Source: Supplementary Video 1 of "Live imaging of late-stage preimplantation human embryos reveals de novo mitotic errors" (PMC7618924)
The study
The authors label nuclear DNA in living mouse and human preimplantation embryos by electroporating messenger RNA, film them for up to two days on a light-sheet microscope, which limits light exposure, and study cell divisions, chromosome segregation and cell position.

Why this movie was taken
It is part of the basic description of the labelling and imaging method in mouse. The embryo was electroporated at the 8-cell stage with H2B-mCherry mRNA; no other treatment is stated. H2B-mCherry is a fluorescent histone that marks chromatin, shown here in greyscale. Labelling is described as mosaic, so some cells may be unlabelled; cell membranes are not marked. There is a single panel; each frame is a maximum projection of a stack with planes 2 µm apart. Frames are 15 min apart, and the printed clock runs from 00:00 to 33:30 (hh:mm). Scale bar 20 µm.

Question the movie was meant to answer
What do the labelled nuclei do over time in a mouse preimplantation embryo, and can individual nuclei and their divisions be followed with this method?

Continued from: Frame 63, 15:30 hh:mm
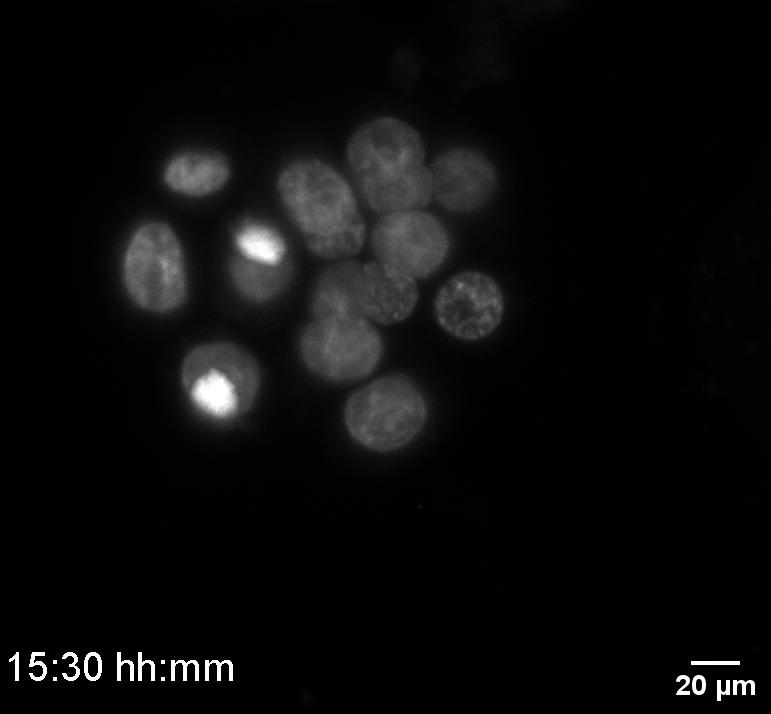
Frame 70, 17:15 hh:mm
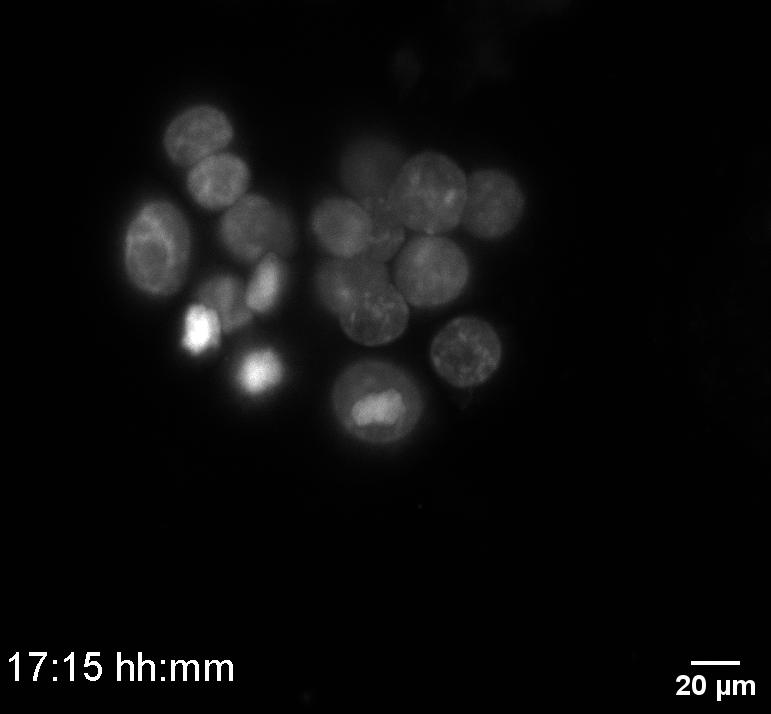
The second round of division is spreading: three more blastomeres segregate their chromosomes, giving an inferred 21 chromatin sets, of which about 20 are resolvable. The first cell is a rosette by 15:45 and has separated by 16:30, one daughter set at the embryo's edge and one near its centre; both decondense into smooth nuclei by 17:00. The central cell shows separate chromosomes by 16:30, then gathers them into a narrower plate at 17:00. Its neighbour toward the edge is intact at 16:30 but splayed by 16:45.

Both have segregated by 17:15, so this neighbour caught up, completing envelope breakdown through anaphase within 45 minutes. The less bright pair lies across the central cell's former plate, along its perpendicular, with one mass overlying an interphase nucleus that has not yet divided again. No bridge is evident.

Some daughters of the 14:00 divisions remain speckled after three hours, whereas newer daughters smooth within 30 minutes. That weakens my simple post-mitotic regrouping explanation; these cells may differ in chromatin state or cell-cycle progress.

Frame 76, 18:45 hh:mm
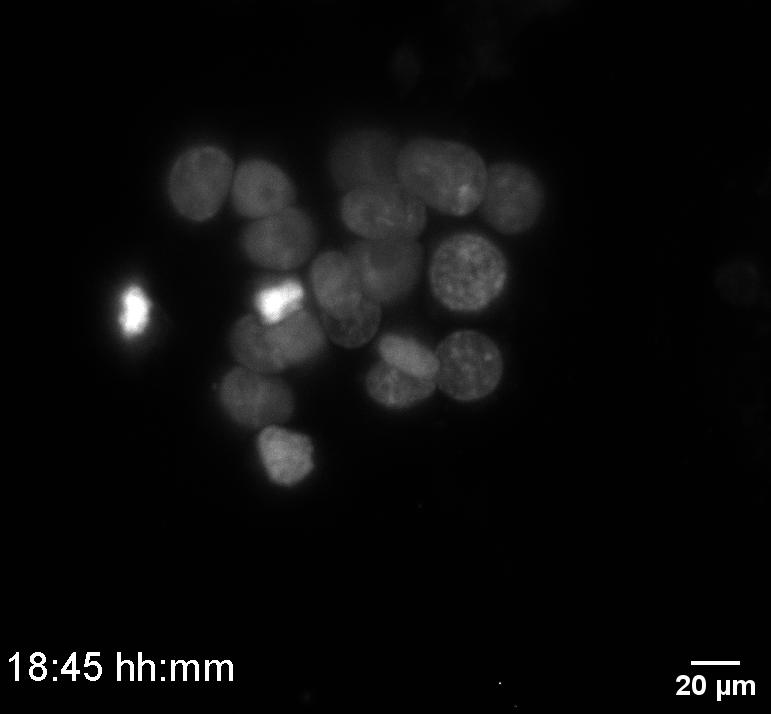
Two more blastomeres complete segregation, giving an inferred 23 chromatin sets, of which about 20 are resolvable. In the outermost cell, the chromatin ring disappears by 17:45 as chromatin turns granular, presumably with nucleolar disassembly. A rosette at 18:00 narrows into an edge-on metaphase plate at 18:30, and by 18:45 the sister sets lie about 60 µm apart along the perpendicular, roughly radial axis.

The lower cell still holds threads within an intact outline at 18:00, but its chromosomes are free at 18:15 and separating into parallel sets at 18:30. It thus spends less time between envelope breakdown and anaphase, as in earlier overtakings.

All four 17:15 masses decondensed rapidly. The one overlying the lower nucleus emerges beside it, still speckled at 18:30, so my claim that newer daughters quickly become smooth was too general. A faint speck appears at 17:30 beside a daughter of the other cell that divided then, the one nearer the edge, close to where its chromosomes had been. It could be a chromosome left outside the nucleus, that is a micronucleus, or debris. Another nucleus becomes granular by 18:45, possibly early prophase.

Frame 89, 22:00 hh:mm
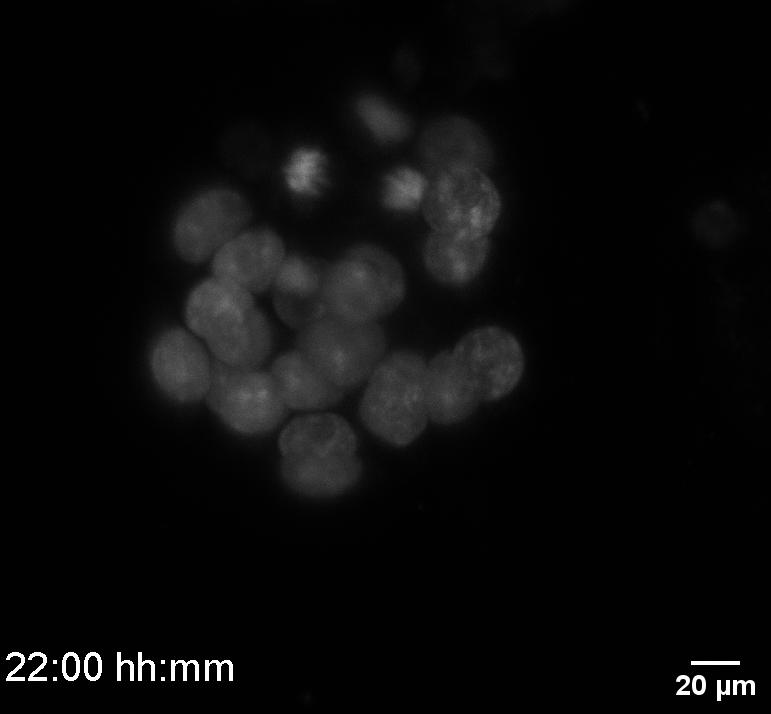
Three more blastomeres segregate their chromosomes, bringing the embryo to an inferred 26 chromatin sets, of which about 22 are resolvable. The granular nucleus of 18:45 was indeed in prophase: its chromosomes are free by 19:00, aligned in a plate from 19:15 to 19:30 and divided into two masses about 50 µm apart by 19:45. After a quieter spell, two overlapping interphase nuclei at the embryo's upper edge give way to a broad mitotic array by 21:30, which by 21:45 resolves into two plates set at an angle. By 22:00 four condensed sets replace them. Two ragged masses about 40 µm apart are probably anaphase sisters; two smoother ones, an outer mass and another over a dim central nucleus, are probably the other pair, about 70 µm apart and slightly ahead, though this pairing is inferred.

In the outermost cell's daughters from 18:45, chromatin surrounds dark centres by 19:45 and later smooths, supporting chromocentre regrouping around re-forming nucleoli in these cells. The earlier speck persists through 19:45 but is no longer evident by 21:00, so its identity remains unresolved.

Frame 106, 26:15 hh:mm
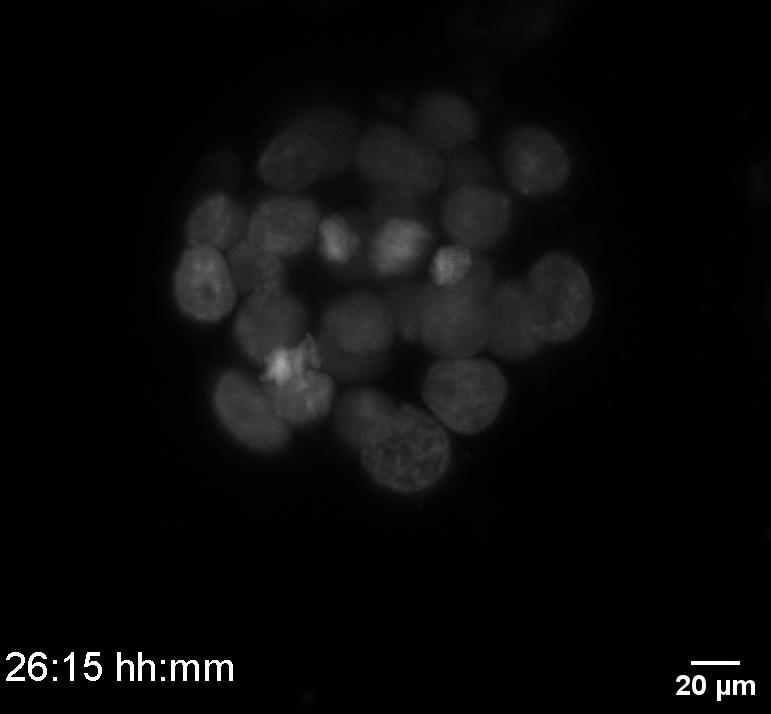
Asynchronous division continues, and probably six more blastomeres segregate their chromosomes, taking the embryo to about 32 inferred chromatin sets, fewer of which are resolvable. The four condensed sets of 22:00 give way to interphase nuclei by 22:45, while a splayed rosette near the edge and a dimmer central array appear. The rosette has split by 23:15 into two compact sister sets about 60 µm apart; the outer one is speckled at 24:00 and smoother later. The central array splits less clearly by 23:30.

After a brief lull, an edge array condenses at 24:30 and has segregated by 25:15. A narrow central plate at 24:45 probably gives the two compact masses flanking its position at 25:30, about 80 µm apart. Two more upper arrays follow: the dimmer is gone by 26:00, and the other splits by 26:15 into two compact sets, while the broader mass between them is probably another cell condensing.

A new ragged array and a large granular nucleus, probably in prophase, show more cells entering M phase. Nearly 12 hours after the second round began, these could be late members or the first of a third round. The nuclear field widens from about 163 to 187 µm between 24:30 and 26:00, then narrows to 171 µm within 15 minutes; this might be fluid gathering and escaping, but no cavity is distinguishable.

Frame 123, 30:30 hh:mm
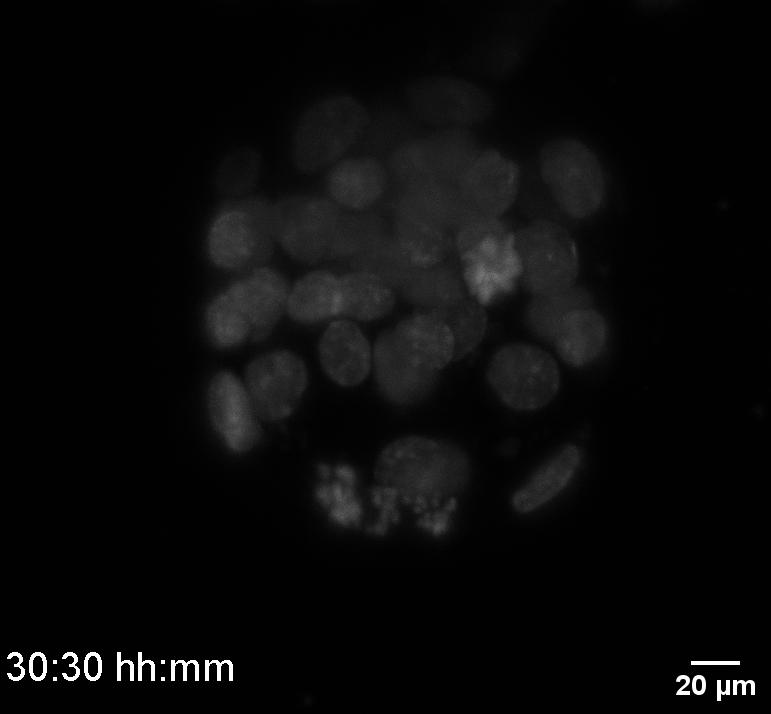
The embryo is now well into the 32-to-64-cell round, and its cells divide in a loose wave. About six separate mitotic arrays coexist at 28:15, and at least eight cells segregate between 26:45 and 29:30, though overlap prevents a reliable total. One outer cell parts its sister sets by about 75 µm at 28:15; another outer plate at 28:30 gives two daughters by 28:45; the central rosette splits by 29:30.

Mitosis at the lower pole looks abnormal. One cell enters by 26:30 and holds a plate from 27:30 to 28:30; a second condenses beside it at 28:00. Their chromosomes then merge in projection, and clumps and beads are scattered along the pole from 29:30 to 30:30, with no sister masses evident. At least one cell has thus been in mitosis over two hours. Failed congression or lost spindle attachment, with the checkpoint holding, would fit; apoptotic fragmentation is an alternative.

A nucleus-free gap beside the lower-pole cells reaches about 47 µm at 28:00, closes by 28:30 as the nuclear field loses about 15% of its area, and reopens to above 30 µm by 30:30. A daughter from 28:45 flattens beside it into a thin rod. This is probably the blastocoel filling, partly collapsing and refilling, and stretching mural trophectoderm, although fluid and membranes are unlabelled.

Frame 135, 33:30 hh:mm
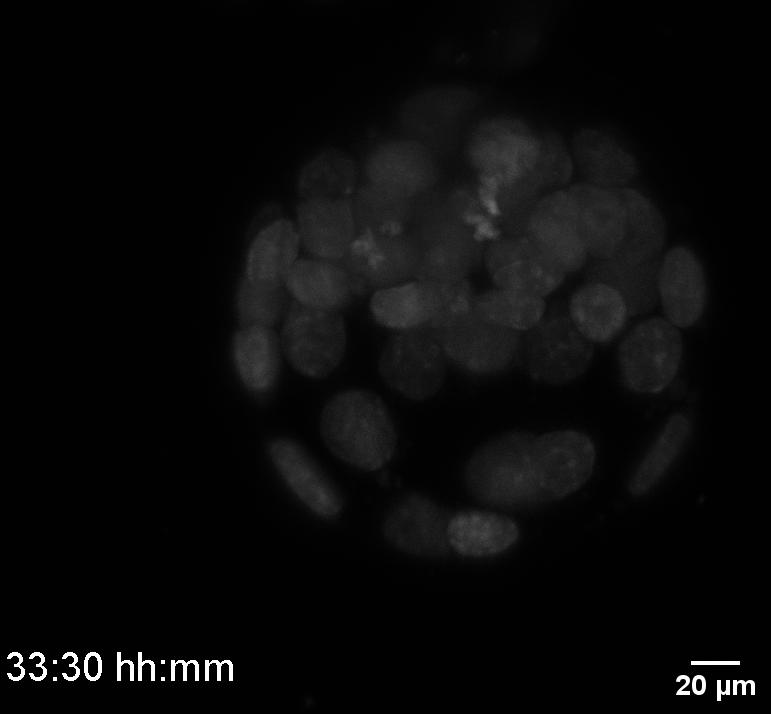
The embryo is now very probably a blastocyst: the nucleus-free gap widens, flattened nuclei line both sides, and most nuclei crowd at the opposite pole, where the inner cell mass probably lies. The nuclear field broadens to about 195 µm at 32:00, falls by about 15% over the next two frames to its narrowest at 32:30, then widens again, repeating the collapse of 28:30. Trophectoderm probably pumps ions and water follows, with a brief leak or contraction emptying part of the cavity; in other work mouse blastocysts in culture also collapse while expanding (PMC12043133).

The scattered lower-pole chromosomes regroup into two clusters by 31:00, touch, condense into a bright mass beside a dim one by 32:00, and decondense from 32:15 into a granular and a dim nucleus. No plate or anaphase is seen in between, and at least one cell has spent about four hours in mitosis. Re-forming nuclei argue against apoptosis. Mitotic slippage is a strong candidate, perhaps in two adjacent cells giving one nucleus each; late or unequal segregation of one cell remains possible.

Other divisions continue: at least five cells segregate, including a pair at 30:45, an upper array whose sets lie about 40 µm apart by 31:30, and an outer pair at 32:30. The irregular clumps at 33:30 could be mitotic or fragmenting. Early divisions were traceable, but crowding now prevents complete lineages in projection.

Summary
A preimplantation embryo divides without overall growth, and each cell's place then shapes its fate. H2B-mCherry reported this through chromatin: condensation, alignment, segregation, then decondensation. All eight nuclei began in interphase. Four blastomeres segregated their chromosomes between 03:15 and 05:00, giving 12 nuclei; after a lull, the other four did so between 09:30 and 14:00, giving 16 chromatin sets. The next round began within minutes (14:15), in a daughter of the first cell to divide. The inferred count reached about 32 by 26:15, and a third round ran as a loose wave, with about six mitotic arrays at once at 28:15. Cells thus kept separate clocks, probably through individual Cdk1 activation and spindle checkpoints. Nuclei moved as the embryo turned one way and then back, and probably recompacted. A nucleus-free gap opened by 28:00, closed by 28:30, reopened by 30:30, shrank again around 32:30 and then widened, with flattened nuclei along it and most others crowded at the opposite pole. This is very probably a blastocoel that fills and partly collapses, with stretched trophectoderm and the inner cell mass region, although fluid, membranes and fates were unmarked.

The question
Partly. Nuclei enlarge, condense, segregate their chromosomes, re-form and reposition, and the method follows this clearly through the first round. Prometaphase (03:00), anaphase (03:15, 09:30), compact sister masses (05:00) and 12 interphase nuclei (05:45) are all resolved, and even a half-hidden nucleus can be followed from 05:45 to its division at 14:00. Most individual divisions can still be staged until about 18:45. After that, overlap hides sisters; 26:15 and 33:30 show that complete lineages cannot be followed in this projection, though the original stack might allow it. Fifteen-minute sampling often misses anaphase, so small segregation errors could escape. Absolute distances in my notes need caution: the printed bar implies 8-cell nuclei about 30 µm wide and a blastocyst near 200 µm, both unusually large. One embryo without an unlabelled control cannot show that development was unperturbed.

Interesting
Early and late groups. Four blastomeres divided hours before the others. The groups may descend from different 2-cell sisters, or electroporation may have delayed some cells. The split is clear and each late cell can be traced to the 8-cell stage, but its cause is unknown. Tracking from the 2-cell stage, alongside non-electroporated controls and later CDX2 and SOX2 staining, would test this.

Overtaking in mitosis. Some cells that entered later segregated first (13:15–14:00, 14:15–15:30). Checkpoint duration may vary with how quickly chromosomes attach. I am fairly confident of the order, less so of the mechanism. Imaging every one to two minutes with kinetochore and spindle markers, plus mild Mps1 inhibition, would test it.

A troubled mitosis. Two lower-pole cells were in mitosis at 28:15; chromosomes there were scattered at 29:30–30:30, regrouped by 31:00 and re-formed nuclei from 32:15, with no anaphase seen. At least one cell spent about four hours in mitosis. Slippage, possibly in both cells, is a strong candidate and resembles another mouse example from this study, but late or unequal segregation could look similar; confidence is moderate at best. Three-dimensional tracking, membrane labelling and single-cell sequencing of the resulting cells would distinguish these.

